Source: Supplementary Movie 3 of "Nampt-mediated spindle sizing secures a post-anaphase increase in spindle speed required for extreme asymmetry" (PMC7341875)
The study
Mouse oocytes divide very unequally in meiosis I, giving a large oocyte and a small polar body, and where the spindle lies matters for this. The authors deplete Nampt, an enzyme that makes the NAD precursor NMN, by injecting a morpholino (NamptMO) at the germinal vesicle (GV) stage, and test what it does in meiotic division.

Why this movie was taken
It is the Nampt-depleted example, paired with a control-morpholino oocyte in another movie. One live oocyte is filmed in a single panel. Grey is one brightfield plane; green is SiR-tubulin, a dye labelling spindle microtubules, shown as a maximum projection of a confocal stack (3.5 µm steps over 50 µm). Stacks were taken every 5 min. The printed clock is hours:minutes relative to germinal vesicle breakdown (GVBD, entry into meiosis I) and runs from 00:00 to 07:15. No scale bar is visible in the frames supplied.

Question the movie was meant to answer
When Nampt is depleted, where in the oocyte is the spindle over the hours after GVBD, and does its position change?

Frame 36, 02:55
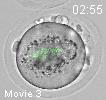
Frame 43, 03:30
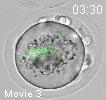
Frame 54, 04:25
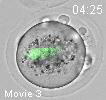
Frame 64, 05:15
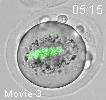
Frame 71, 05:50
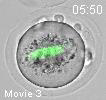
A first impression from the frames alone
The spindle makes repeated reversible excursions along one axis, always toward the same cortex. Seen: the SiR-tubulin band shifts outward by about 03:20, slips back by 03:40, reaches farther at 04:45-04:50, returns almost to the centre by 05:35-05:45, then edges out again from 06:10. Both ends move the same way at nearly constant length, while the granule ring stays put. Established: migration in mouse oocytes is mainly actin-driven and normally becomes self-reinforcing near the cortex. Inference: Nampt loss may spare force generation and directional choice but remove the feedback or anchoring that makes an advance stick; alternatively a restoring force stays dominant. The background asks only about position, so a recoil phenotype would be more specific than 'stays central'.

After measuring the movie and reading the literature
One Nampt-depleted spindle wanders before reaching the cortex
In the one Nampt-depleted egg cell filmed, the division spindle made one clear slide of about 6-8 µm back toward the centre over an hour, then reached the edge in a late move just before division; one control cell showed no such slide at that stage, and the cause is untested.

What cannot be tested comes first: one Nampt-depleted oocyte and one control cover this stage, both as projections, so neither cause nor frequency can be judged.

Mouse oocytes move their first meiotic spindle from the centre to the cortex before dividing. The first reader saw repeated advances and retreats. One retreat is clear (1 of 1 NamptMO oocyte, 0 of 1 control). Measured from the fitted membrane, the spindle centroid was 10.1 px toward the left cortex at 04:45 and 1.6 px at 05:40; a pixel is about 1 µm. Both ends went back, and the leading edge retreated about 6 px even at fixed thresholds while dye signal rose. Against a pure translation, the brightest part of the band flipped from front to rear at the same time, and synthetic spindles show that such a flip can mimic up to about 4 px. So shading or tilt may contribute up to half. The earlier 03:20-03:40 retreat, about 3.7 px, lies within the noise limit.

The proposed explanation, loss of the feedback or anchoring that makes an advance stick, is not needed. The leading pole was still about 10 px from the cortex when it turned, and the spindle later moved 7 px in 20 min and reached the cortex by 07:15. Shuffling its own steps produces as large a retreat in 24% of trials, though this test is weak. The control also reversed by 4-6 px, but before 03:00, in dim frames and before its bipolar spindle at 04:05, so this may not be the same phase. Afterwards it retreated by at most 0.6 px.

The paper concludes that migration is normal, from hourly means over 15 and 21 oocytes (Fig. 2f, g), and its stills of this oocyte skip from 03:40 to 07:10. Sampled hourly, this oocyte is flat for three hours and then jumps. I found no mention of the retreat in what I read.

The nearest paper opened, PMC6959240, describes random spindle motion before commitment and a need for mitochondria around the spindle. The source paper finds lower ATP and spindle TOM20 after depletion. That Nampt loss prolongs wandering is therefore a possible inference, but ordinary variation is more likely. The deciding test is path straightness in 3D tracks of control, NamptMO and NMN-rescued oocytes.

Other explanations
1. Ordinary cell-to-cell variation in commitment time, unrelated to Nampt. FOR: n=1 per arm, group means do not differ. AGAINST: no sizeable retreat after 03:05 in the one control. It is a version of the best reading; about 70% likely that Nampt plays no part.
2. Restoring force or lost cortical feedback/anchoring (first reader). FOR: return nearly to centre; not excluded by the weak shuffle test. AGAINST: a random walk suffices; leading pole was still about 10 px from the cortex at the turn; spindle finally arrives; authors report normal cortical actin thickening before anaphase (reply to reviewers). About 12%.
3. Tilt, depth shading or a change in microtubule density. FOR: projection only; brightness peak flips front to rear; synthetic flip gives up to about 4 px. AGAINST: both edges move the same way; fixed-threshold leading edge retreats while signal rises. As the whole cause about 18%; as a contributor likely.
4. Stage drift, whole-oocyte motion or granule flow. AGAINST: membrane-relative positions, granules at most 1.3 px (no positive control). About 5%.
5. Compression or tracking noise: may explain 03:20-03:40; unlikely for 04:45-05:40. About 5%.
6. Poor oocyte health: cortical blebs persist. Could underlie 1; not tested.

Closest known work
PMC6959240 (opened, passages read) is nearest. Same: mouse MI spindle; random motion first in the simulation and in the authors' earlier biphasic account, then directional migration; direction reversed by moving optogenetic FMN2 recruitment to the other pole (5 of 7); migration impaired when peri-spindle mitochondria are clustered or reduced. Differs: no Nampt; reversal imposed.
PMC7341875 (source, opened): no reversal reported in what I read.
PMC6168559 (opened, a check, keyword search): same laboratory, post-anaphase migration; no relevant hit.
PMC8077531 (opened): no match for the terms tried.
PMC4725770 (not opened; abstract opening): zygote spindle centring.
LEFT AS NEW: only that one untreated-by-light, Nampt-depleted spindle retreats by several µm after bipolarity and then reaches the cortex late. The earlier biphasic-migration paper was not found in the open search.

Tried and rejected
Drift and whole-cell motion. Brightness gain (fixed thresholds). Compression (synthetic spindles), rejected for the main retreat only. "Repeated excursions": 1 of 2 retreats passes the noise limit. "Advance does not stick": contradicted by arrival at the cortex by 07:15. Recoil as a special process: not supported, but not excluded, by a low-power shuffle test (p = 0.24). "Constant length": only roughly so, 24-28.5 px. Shading: could not be rejected as a contributor. Ten searches gave no report of Nampt-linked reversal; the search covers titles and abstracts only.

